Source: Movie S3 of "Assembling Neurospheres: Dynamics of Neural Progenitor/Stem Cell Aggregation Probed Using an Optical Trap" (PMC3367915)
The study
The authors culture neural progenitor/stem cells from the hippocampus of adult Sprague-Dawley rats as neurospheres (floating clusters of cells), break these up into single cells and smaller neurospheres, and use an optical trap to move chosen cells and study how they interact with one another and with neurospheres.

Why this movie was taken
It is one of the single cell and neurosphere trials, with no drug treatment mentioned. The sample is in PBS on an agarose-coated coverslip. One cell is held by a focused 1064 nm laser, brought towards a neurosphere, kept near it for a time, and then the trap is moved away. The neurosphere itself cannot be moved by the trap. Single panel, grey transmitted-light view through a 100X oil objective, with no fluorescent marker. The white X marks the trap focus, not the cell itself. Printed clock 0.00 to 20.16 s, 127 frames, about 0.16 s apart. Scale bar 10 µm.

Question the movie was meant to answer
How do the single cell and the neurosphere behave when the trap brings them close together, and where is the cell relative to the trap focus when the trap is moved away?

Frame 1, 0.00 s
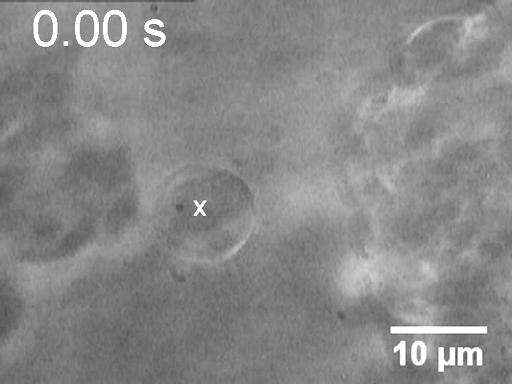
A single neural progenitor cell, freed from its neurosphere, is held in suspension by the optical trap, with larger cell masses on either side of it. In culture, adult hippocampal progenitors grow as floating clusters held together by adhesion between neighbours, known from other work to involve cadherins such as N-cadherin, along with integrins and the matrix the cells secrete. Dissociation strips away those contacts, and the experiment asks whether a lone cell can re-form them within seconds. The laser pulls on the cell because its refractive index is higher than that of the PBS, with forces probably in the piconewton range. The trap therefore acts as a gentle test of attachment: a cell that follows the departing focus is weakly bound or unbound, while one that lags or stays behind is being held by something stronger.

The cell is round, about 10 µm across, with no visible processes, as expected for an intact, unattached cell; its outline is sharp only on the neurosphere side, so its plane of focus is not yet settled. The focus lies inside it, about 1 µm from its centre. The broad, textured mass roughly 9 µm away, beside the scale bar, is probably the target neurosphere; its margin is blurred, so part of it lies outside the focal plane. The mass on the other side is nearer, about 3 µm away, but no contact is evident with either.

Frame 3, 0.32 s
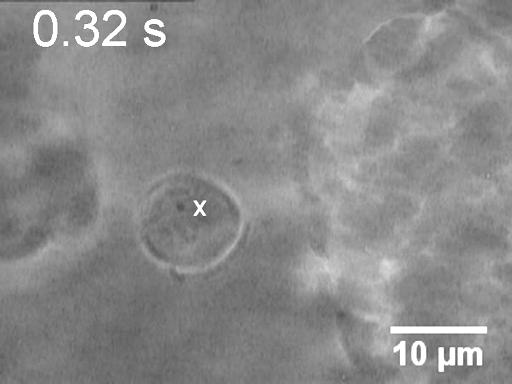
The trap holds the single progenitor while the stage carries the neurosphere toward it, so this approach is imposed from outside and is not migration. Both cell masses shift together by about 4 µm in 0.32 s, while the focus stays fixed. The cell moves only about 2 µm in the same direction, nearly all of it in the first half of the interval, then holds position as the masses keep going. Drag from the moving PBS probably pushed it to a new balance point; at roughly 13 µm/s, a cell this size would feel about 1 pN. The focus now lies on the neurosphere side of the cell's centre.

The gap to the neurosphere narrows to about 7 µm, while that to the other mass widens to about 4.5 µm, which argues against the cell being tethered there. The cell stays round, about 10.5 µm across now that its outline is sharper, with no visible contact.

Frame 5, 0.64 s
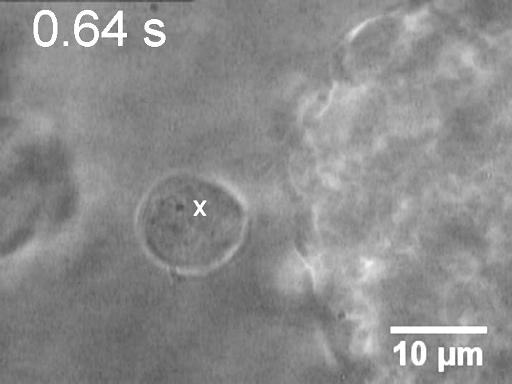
The trap still holds the progenitor in place while the stage brings the neurosphere closer, now at about half the earlier speed. Both cell masses shift another 2 µm or so in 0.32 s, roughly 6 µm/s, so drag on the trapped cell should fall to about 0.5 pN. The cell's outline moves by only 0.2-0.3 µm and, if anything, toward the neurosphere, so the trap easily balances this load and the cell is not being carried along. The gap to the neurosphere shrinks to about 5 µm, still too wide for surface adhesion molecules, which reach only tens of nanometres, to engage.

The cell's outline widens slightly, to about 11 µm, with a blunt corner facing the neurosphere. This probably reflects a changed focal plane or slight rotation, since the neurosphere's margin and the cell's granules also sharpen; an active protrusion is not established. The gap on the other side opens to about 6 µm with no visible tether.

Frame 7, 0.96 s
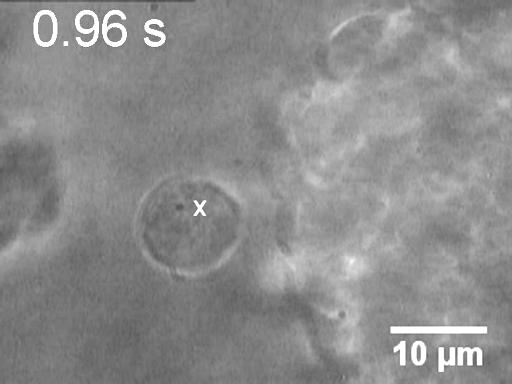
The trap keeps the progenitor parked while the stage brings the neurosphere in at a steady 5-6 µm/s, so drag on the cell should be about the same as before. The neurosphere and the mass behind the cell again shift together by nearly 2 µm, yet the cell's trailing edge stays put. The nearest facing surface of the neurosphere is now roughly 3-4 µm away, still beyond the reach of adhesion molecules, and no process bridges the gap.

The blunt corner facing the neurosphere has softened and the cell is again rounder, about 11 µm across. That weakens the case for a protrusion and favours slight rotation or refocusing. The focus sits about 2 µm from the cell's centre, at least as much sideways to the approach as along it, so drag alone does not explain it; the trap may be gripping a denser region.

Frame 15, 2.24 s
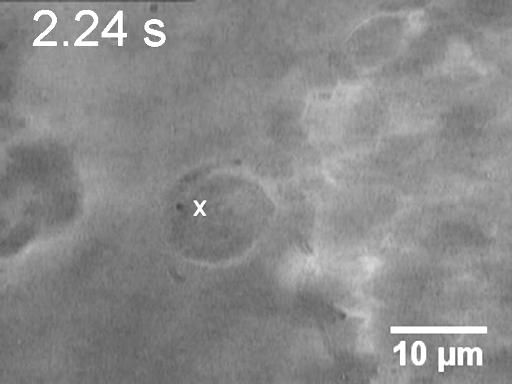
The trap has begun to draw away from the neurosphere, and the progenitor moves with the neurosphere rather than staying on the focus. The approach ended near 1.4 s, and the surfaces stayed about 1-2 µm apart, possibly touching out of plane, until about 1.8 s. Both masses then reversed by roughly 2.5-3 µm, reaching about 10 µm/s. The cell travelled about as far, keeping its spacing from the neurosphere. The focus, previously near the cell's centre, is now about 2 µm behind it on the far side, still inside the outline.

This could be early attachment: adhesion bonds or membrane strands too fine to resolve would hold the cell back. Drag also acts in this direction, probably at 0.8-0.9 pN, and faster flow earlier shifted the cell about 2 µm, so adhesion is unproven. The cell narrows to a blunt point facing the neurosphere, as a pull there would make it, but this corner returned when the neurosphere sharpened, favouring a surface feature visible in one plane.

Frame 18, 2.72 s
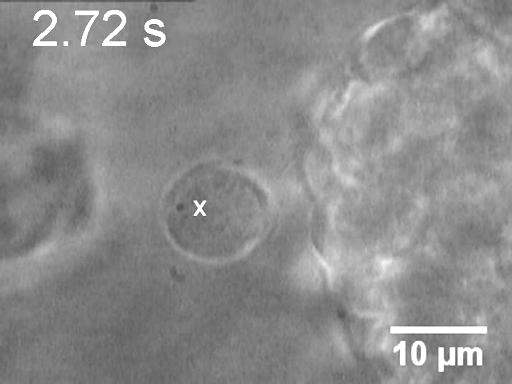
The trap is now winning against whatever was pulling the progenitor toward the neurosphere: the cell no longer follows the retreating mass. Both cell masses travel roughly another 1.3 µm away, mostly before 2.56 s, and then nearly stop. The cell first edges along with them, then slips back by nearly 1 µm as they slow. That timing fits drag, which fades when the PBS stops flowing. A firm adhesive tether should have kept the cell's spacing fixed, so the case for early attachment weakens. The visible gap to the neurosphere is now about 4 µm.

The cell's centre still lies about 1.7 µm from the focus on the neurosphere side. With little drag left, this may reflect off-centre gripping, unfinished recoil or a weak strand. Hazy brightness lies in the gap, but no clear strand is resolved.

The neurosphere's surface cells come into sharper focus while the progenitor's blunt corner softens, so my link between that corner and the sharp plane looks unreliable; rotation or slight deformation remains possible.

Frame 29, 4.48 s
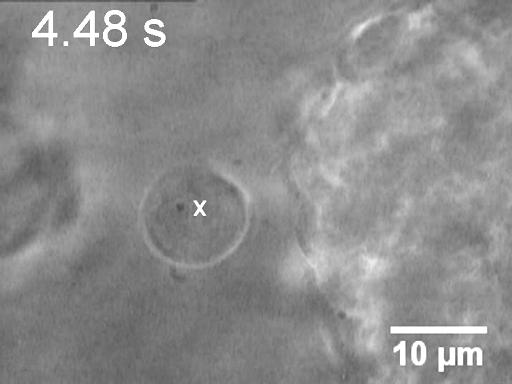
The trap draws the progenitor away from the neurosphere, showing that no firm attachment holds it. From 2.72 to about 4.16 s both masses barely move, yet the cell slides about 1.2 µm back toward the focus, fast at first and then slower. Its gap to the neurosphere widens to about 5 µm without tugging on the neurosphere's edge or exposing a strand between them. Most of the leftover offset I questioned at 2.72 s was therefore unfinished recoil.

As the neurosphere's margin sharpens, it shows fine, slanted, hair-like processes about 2-3 µm long, probably filopodia, pointing toward the cell's flank beside its blunt corner. They move with the neurosphere, so they belong to it; their tips still stop 2-3 µm short of the cell. If anything re-forms a link at a distance, these are the likeliest candidates.

The recoil takes roughly a second, slower than the few tenths expected from trap strength and free drag alone. Extra friction near the agarose, or a weak trap on so large a cell, probably explains this; a fine, yielding tether is not excluded.

By 4.48 s a new approach has begun: both masses shift more than 1 µm, and drag carries the cell about 1 µm with them, putting its centre slightly past the focus on the far side. The cell is rounder again, favouring rotation or a focus change over a lasting protrusion.

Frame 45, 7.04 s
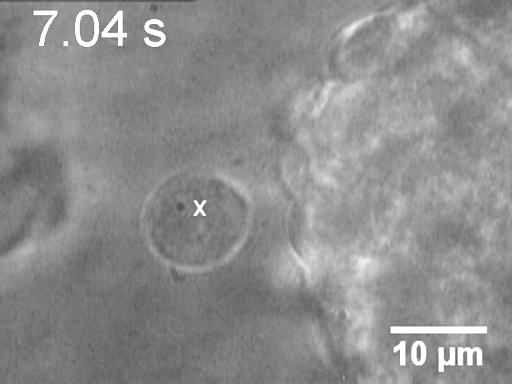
The trap holds the progenitor near the neurosphere without contact, and the cell shows no sustained movement toward it. For about 2 s both masses stay nearly still. The cell drifts roughly 0.4 µm toward the neurosphere, mostly by 5.6 s, and then almost stops. That timing fits recoil after the previous drag pulse better than crawling or attraction. This drift takes about a second, like the earlier recoil in the opposite direction. The similarity favours a weak trap or surface friction over a neurosphere tether as the cause of the slow return, though the displacement is small.

Between 6.56 and 7.04 s the stage brings both masses another 0.6-0.7 µm, and drag pushes the cell back by only about 0.2 µm. The visible gap shrinks to about 3.5 µm, still beyond molecular adhesion range. The neurosphere's hair-like processes, probably filopodia, reach across part of it, leaving their tips about 2 µm from the cell's flank, with no bridge yet.

The cell keeps its blunt, bright corner without extending it, so no growing protrusion is evident. The focus stays off-centre, mainly sideways to the approach, which again points to uneven optical gripping.

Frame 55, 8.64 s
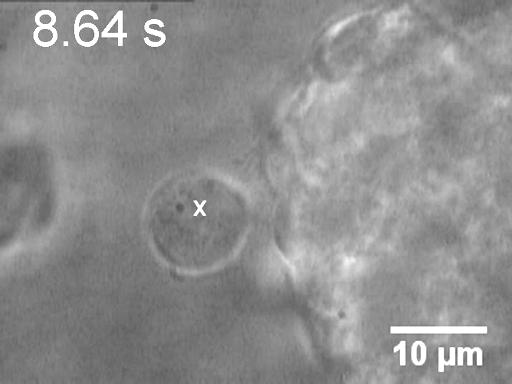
The trap still holds the progenitor almost in place while the stage brings the neurosphere closer, so the narrowing gap reflects imposed movement, not cell attraction or migration. After a near pause, both masses creep in by about 0.7 µm up to 8.3 s, then advance another 0.8 µm in the last 0.3 s. At that final speed, about 2.5 µm/s, drag should be only 0.2-0.3 pN, and the cell is barely displaced.

The visible gap falls to roughly 2.5 µm, still too wide for direct cadherin binding between the cell surfaces in this plane. The neurosphere's fine, slanted processes now come much closer, with their tips within about 1 µm of the cell's flank. Filopodia could make the first contact here before the two surfaces meet, but no tip is seen to touch.

Different internal granules come into view as the cell's corner softens, while the cell stays round and about 11 µm across. Rotation or a small change in focal depth fits this better than growth toward the neurosphere. The processes keep their length as they approach, so they too are carried in and not growing; there is still no sign of an active response to proximity.

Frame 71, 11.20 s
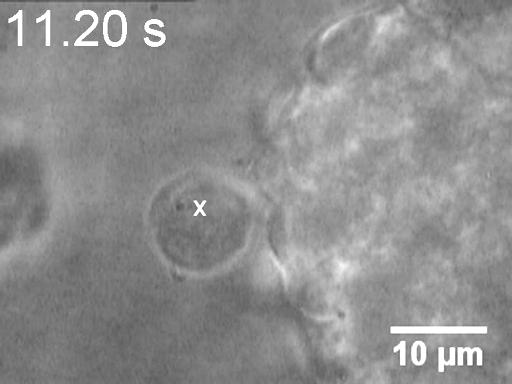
The trap keeps the progenitor close while the stage brings the neurosphere nearly up to it, so attachment is possible but still unproven. Both masses hold almost still until about 9.9 s, then advance about 0.7 µm within half a second and only slightly afterwards. At roughly 1.5 µm/s, drag should be only 0.1-0.2 pN.

The neurosphere's hair-like processes, probably filopodia, are the first parts to reach the cell: by 9-10.5 s their tips meet the bright rim on its flank. This contact is in projection, so a tip could still pass above or below the cell.

The cell ends 0.3-0.4 µm closer to the neurosphere, with most of the drift coming after that pulse. PBS flow would have pushed it the other way, so this is probably delayed recoil, as before. Its centre now sits almost on the focus along this line, so a weak pull is possible, but the change is close to measurement error.

The clear gap shrinks to about 1-1.5 µm. The cell's blunt corner now meets the haze at the neurosphere's edge, where membranes could also touch. Neither the cell nor the neurosphere's edge spreads or flattens as in established adhesion.

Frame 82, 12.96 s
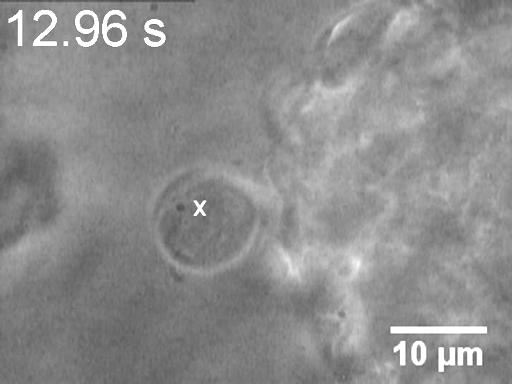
The trap begins to leave the neurosphere after the closest approach of the trial so far, and the progenitor follows the neurosphere, making attachment more plausible than before. Until about 12.0 s both masses edge in by another 0.4 µm or so, nudging the cell back slightly. The cell's bright corner then runs into the neurosphere's edge with no clear gap, and a short bright spike, probably one of the neurosphere's filopodia seen at a new depth, stands at the junction. Membranes, filopodia or both may be touching here, although overlap at different depths would look similar.

From about 12.2 s the masses reverse at nearly 2 µm/s, travelling roughly 1.6 µm. The cell goes about 0.7 µm the same way, leaving its centre some 0.4-0.8 µm past the focus on the neurosphere side. Drag at this speed should be only about 0.2 pN. Approach pulses of similar speed pushed the cell back by only 0.1-0.3 µm, but they were shorter, and the trap restores slowly, so drag could still explain much of this shift.

The cell's corner still tapers into a bright band reaching the neurosphere's edge. Adhesive membrane contact could draw it out this way, but both surfaces also changed focus, and new process growth is not established.

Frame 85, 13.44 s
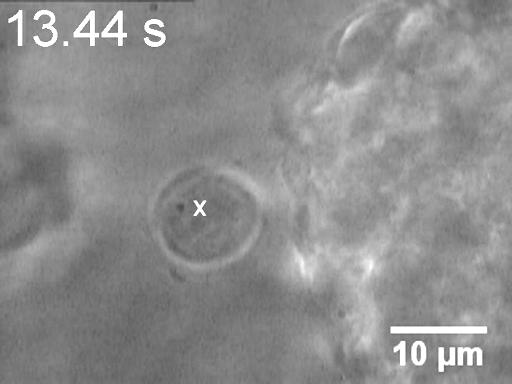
The trap now holds the progenitor back as the neurosphere leaves, so the attachment I thought more plausible at 12.96 s loses ground. Both masses retreat steadily by roughly 1.2-1.4 µm, at about 2.5-3 µm/s. The cell creeps only about 0.1 µm along that line. A firm adhesive link should have carried the cell with the neurosphere.

Drag should still be about 0.25-0.3 pN toward the neurosphere. Balanced against the trap, it can largely explain why the cell's centre remains 0.5-0.9 µm past the focus.

The bright band between the cell's corner and the neurosphere thins into haze, leaving an apparent gap of about 2 µm, while the corner rounds up. A weak membrane contact may have let go, or a fine process may be stretching unseen, but refocusing or rotation could produce the same look. The neurosphere's edge shows no resolvable pull toward the cell.

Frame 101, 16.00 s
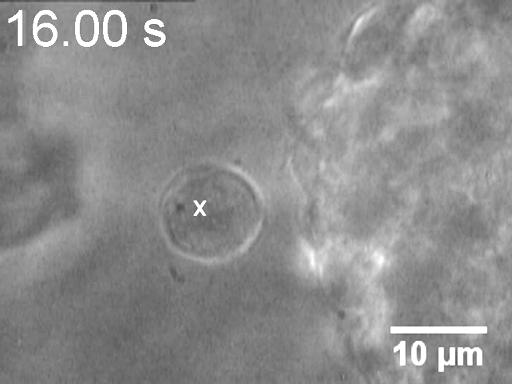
The progenitor again ends shifted toward the neurosphere, so a weak attachment regains some plausibility after the doubt at 13.44 s. The masses first retreat about 0.7 µm, then edge back in by about 0.8 µm by 14.72 s, and the cell slides back with them by roughly half a micrometre or more until 14.40 s. It then moves toward the neurosphere while the masses are still edging in. Drag cannot cause that, so a pull from the neurosphere could; but an abrupt refocus at 14.88 s comes with much of this shift and could also reset where the trap grips the cell.

Bright haze fills the 2 µm between the cell's corner and the neurosphere near 14.5 s, so contact at another depth is possible. The masses then retreat by a little over 1 µm, stopping near 15.7 s.

At 16.00 s the cell's centre lies about 1 µm past the focus on the neurosphere side. Drag peaked at only about 0.3 pN, and the offset has not shrunk in the 0.3 s since the masses stopped. A fine tether would explain this, but slow recoil or the new trap depth could too.

The visible gap is about 3 µm with no strand resolved across it. As the focal plane changes, the cell looks rounder and its corner fades, so that corner was probably not a lasting process.

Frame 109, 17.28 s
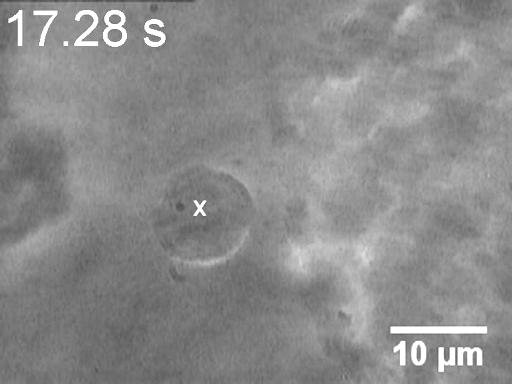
The progenitor now behaves as if something holds it off the trap centre, a stronger hint of attachment than before, though not proof. From 16.00 to about 16.6 s the stage is nearly still, so drag has gone, yet the cell stays about 1 µm past the focus. With the earlier pause, that makes nearly a second without visible return, whereas after the first retreat most of a similar offset had gone in that time. Slow recoil alone, which I offered at 16.00 s, now looks unlikely. A trap refocused to a new depth could still rest off-centre in the cell: in a companion trial with a cytochalasin-treated cell that did not adhere, the cell sat about 2 µm off the focus for over a second in still fluid.

Both masses then reverse by 1.2-1.5 µm, bringing the neurosphere toward the trap at up to roughly 3-4 µm/s. The cell travels nearly as far, bringing its centre close to the focus, and the gap stays near 3 µm. A thin tether slackening would let the trap pull the cell back like this, with drag helping. Friction against the agarose could equally carry it with the stage, and no strand is resolved.

An abrupt refocus at 17.28 s blurs both surfaces, so the cell's faded outline does not show a shape change.

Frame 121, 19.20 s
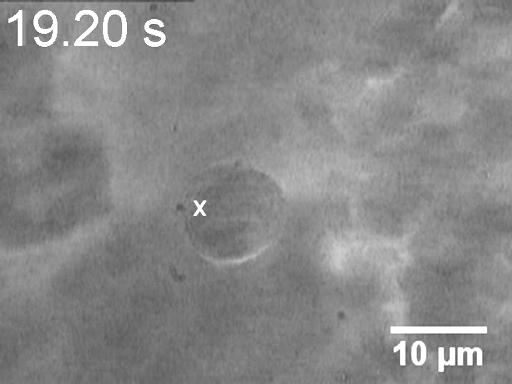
The progenitor goes with the neurosphere rather than the departing trap, which fits a new attachment but does not prove it. The stage first brings the neurosphere another 1-1.5 µm nearer by 17.60 s, leaving a visible gap of about 1.5 µm. The cell stays round, near the focus and almost still, so the strong agarose friction I offered at 17.28 s looks less likely.

After 18.24 s both masses retreat, slowly until 18.88 s and then by nearly 4 µm in 0.32 s. The cell follows by about 0.8 µm and then 2.4 µm, leaving its centre roughly 3.6 µm past the focus, the largest offset so far. At 18.88 s it was already about 1.3 µm off, more than similar flow gave at 13.44 s, hinting at a compliant membrane link.

The final jump, at about 12 µm/s, adds roughly 1 pN of drag, and similar flow moved the cell 2 µm at the start. The simultaneous refocus may also weaken the trap and hides any strand in the haze. Whether the cell returns once flow stops is the key test.

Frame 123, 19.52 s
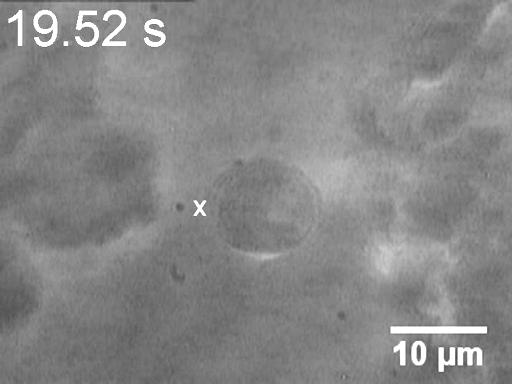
The progenitor has now left the optical trap and travels with the neurosphere, the strongest sign of attachment so far but still not proof. Both masses retreat nearly 5 µm in 0.32 s, at a steady 15 µm/s. The cell follows by about 1.4 µm and then 2 µm, nearly catching up with their pace as its edge passes the focus and the trap loses its hold. Its centre is now about 7 µm from the focus, which lies about 1.4 µm outside the cell.

Flow of 13 µm/s early on displaced the cell only about 2 µm, so an adhesive link may have helped pull it out. A companion trial supports this: when the stage carried a neurosphere away at 12 µm/s and then faster, for about half a second each time, a cytochalasin-treated cell that had not adhered shifted by only 1-2 µm and stayed trapped. The laser's grip may differ between trials, however; drag here nears 1.5 pN, and the changed focal depth may have weakened the trap. Once released, even an unattached cell would be carried along.

The cell still lags the neurosphere by about 1.4 µm over this interval, so any link must stretch or have slack. The cell stays round, with no strand resolved.

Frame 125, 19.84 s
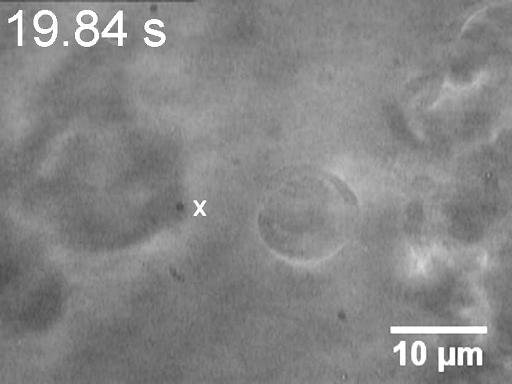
The freed progenitor keeps company with the neurosphere, leaving the trap behind, and the trap shows no sign of recapturing it. The cell moves about 4 µm at a nearly constant 13 µm/s, while the neurosphere and the mass behind it slow from about 11 to 9 µm/s and travel 3.2-3.4 µm the same way. The focus now lies about 6 µm outside the cell's edge, where its pull should be negligible.

The cell no longer lags as it did at 19.52 s; it gains roughly 0.6-0.8 µm on the neurosphere. Something pulling it toward the neurosphere, such as a stretched membrane link or filopodium recoiling after release, would do this. PBS and substrate moving with the stage would carry a loose cell along at about the stage's pace, but should not bring it closer, unless the liquid keeps flowing as the stage slows. The gain therefore adds some weight to attachment beyond mere escape, although refocusing makes so small a distance uncertain.

A dark crescent appears inside the cell's margin facing the neurosphere as the outline sharpens. It could be peripheral cytoplasm or a shallow bleb now in focus; the cell remains round, with no strand resolved across the gap.

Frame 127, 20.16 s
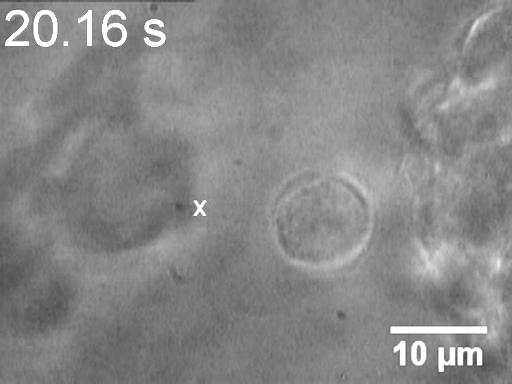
The progenitor ends outside the trap and close to the neurosphere, the outcome expected if it had attached, though the bond itself is never seen. Both masses travel only about 0.7-1.1 µm, nearly all by 20.00 s, while the cell goes about 1.6 µm before slowing at the same moment. It thus gains roughly another half micrometre, and since leaving the trap it has closed about 1 µm on the neurosphere as the stage slowed. Flow moving with the stage would carry a loose cell but should not draw it in, so an elastic link pulling it back is the better reading, with lingering flow and refocusing as rivals. Its near edge is now about 8 µm from the focus, so the return test I proposed at 19.20 s can no longer be made.

The gap, 3-4 µm, is about what it was at 16.00 s. The two bodies do not touch in this plane, so any link must be a fine process or tether; the neurosphere's filopodia, perhaps carrying cadherins, are candidates, but none is resolved across the gap. In fibroblasts, 2 s of contact was enough for cadherin bonds that broke only at tens of piconewtons (PMC8190030), well above the drag here.

As focus sharpens, a thin crescent appears along the cell's margin away from the neurosphere, while the one facing it persists. Shallow blebs or overlapping contours at different depths could produce both, so neither shows growth toward the neurosphere.

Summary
Neural progenitors hold together in neurospheres by surface adhesion. Here an optical trap, probably exerting piconewton forces, tests whether a lone progenitor binds one. The focus stays fixed in view while the stage moves the neurosphere, so PBS drag also acts on the cell.

The cell starts round and about 9 µm from the neurosphere (0.00 s). The first approach brings the surfaces within 1-2 µm by 1.4-1.8 s. During the retreat the cell shifts toward the neurosphere (2.24 s), then slides back to the focus by about 4.16 s, so no firm bond has formed. In a slower approach, hair-like processes on the neurosphere, probably filopodia, reach the cell's flank by about 9-10.5 s, and the cell's corner overlaps the neurosphere's edge at 11.4-12.3 s. In later retreats the cell follows partly, and from about 15.7 to 16.6 s it stays about 1 µm off the focus with little flow. After a last approach, the retreat from 18.24 s pulls it out of the trap by 19.52 s. It then closes about 1 µm on the neurosphere as the stage slows and ends 3-4 µm from it, still round, with no spreading contact.

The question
Position is clear: when the trap finally leaves, the cell stays on the neurosphere side, its near edge about 1.4 µm outside the focus at 19.52 s and about 8 µm at 20.16 s. Earlier, the trap reclaimed it (2.72-4.16 s). The study's own test for adhesion is a trapped cell that fails to follow the focus, and this cell meets it.

Attachment is therefore likely, but the bond is not seen. For it: the offset held without flow, the cell's gain on the slowing neurosphere, and a companion trial in which a cytochalasin-treated, non-adhering cell stayed trapped through similar flow. Against it: the final retreat ran at about 15 µm/s with a focus change, so drag and a weakened trap could have freed a loose cell. Because a gap remains, the link would have to be a filopodium or thin tether and not the close membrane contact seen when a cell stays pressed to a neurosphere in another trial.

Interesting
1. Resistance to the trap seems to grow with contact: the cell recoils after the first retreat but stays offset from about 15.7 to 16.6 s, after processes and edges have met. Bonds could be forming within seconds. Confidence is low to moderate, because trap depth also varied. Repeat at fixed focus with set dwell times, a calibrated trap, and matched retreats far from any neurosphere; then remove calcium or block N-cadherin.

2. Fine slanted processes, 2-3 µm long, stand on the neurosphere's margin from about 3 s and are carried onto the cell's flank by 9-10.5 s. Filopodia could make first contact and later act as the tether. Confidence is moderate that they exist and low that they bind, since none is seen bridging the final gap. Fast three-dimensional imaging with a membrane or actin label, with and without actin inhibition, would tell.

3. Thin crescents line the rounded cell's margin at 19.84-20.16 s. They could be shallow blebs, from dissociation, PBS or laser stress. Confidence is low, since overlapping contours could look the same. Compare trapped and untrapped cells, in medium and PBS, using membrane and viability dyes.

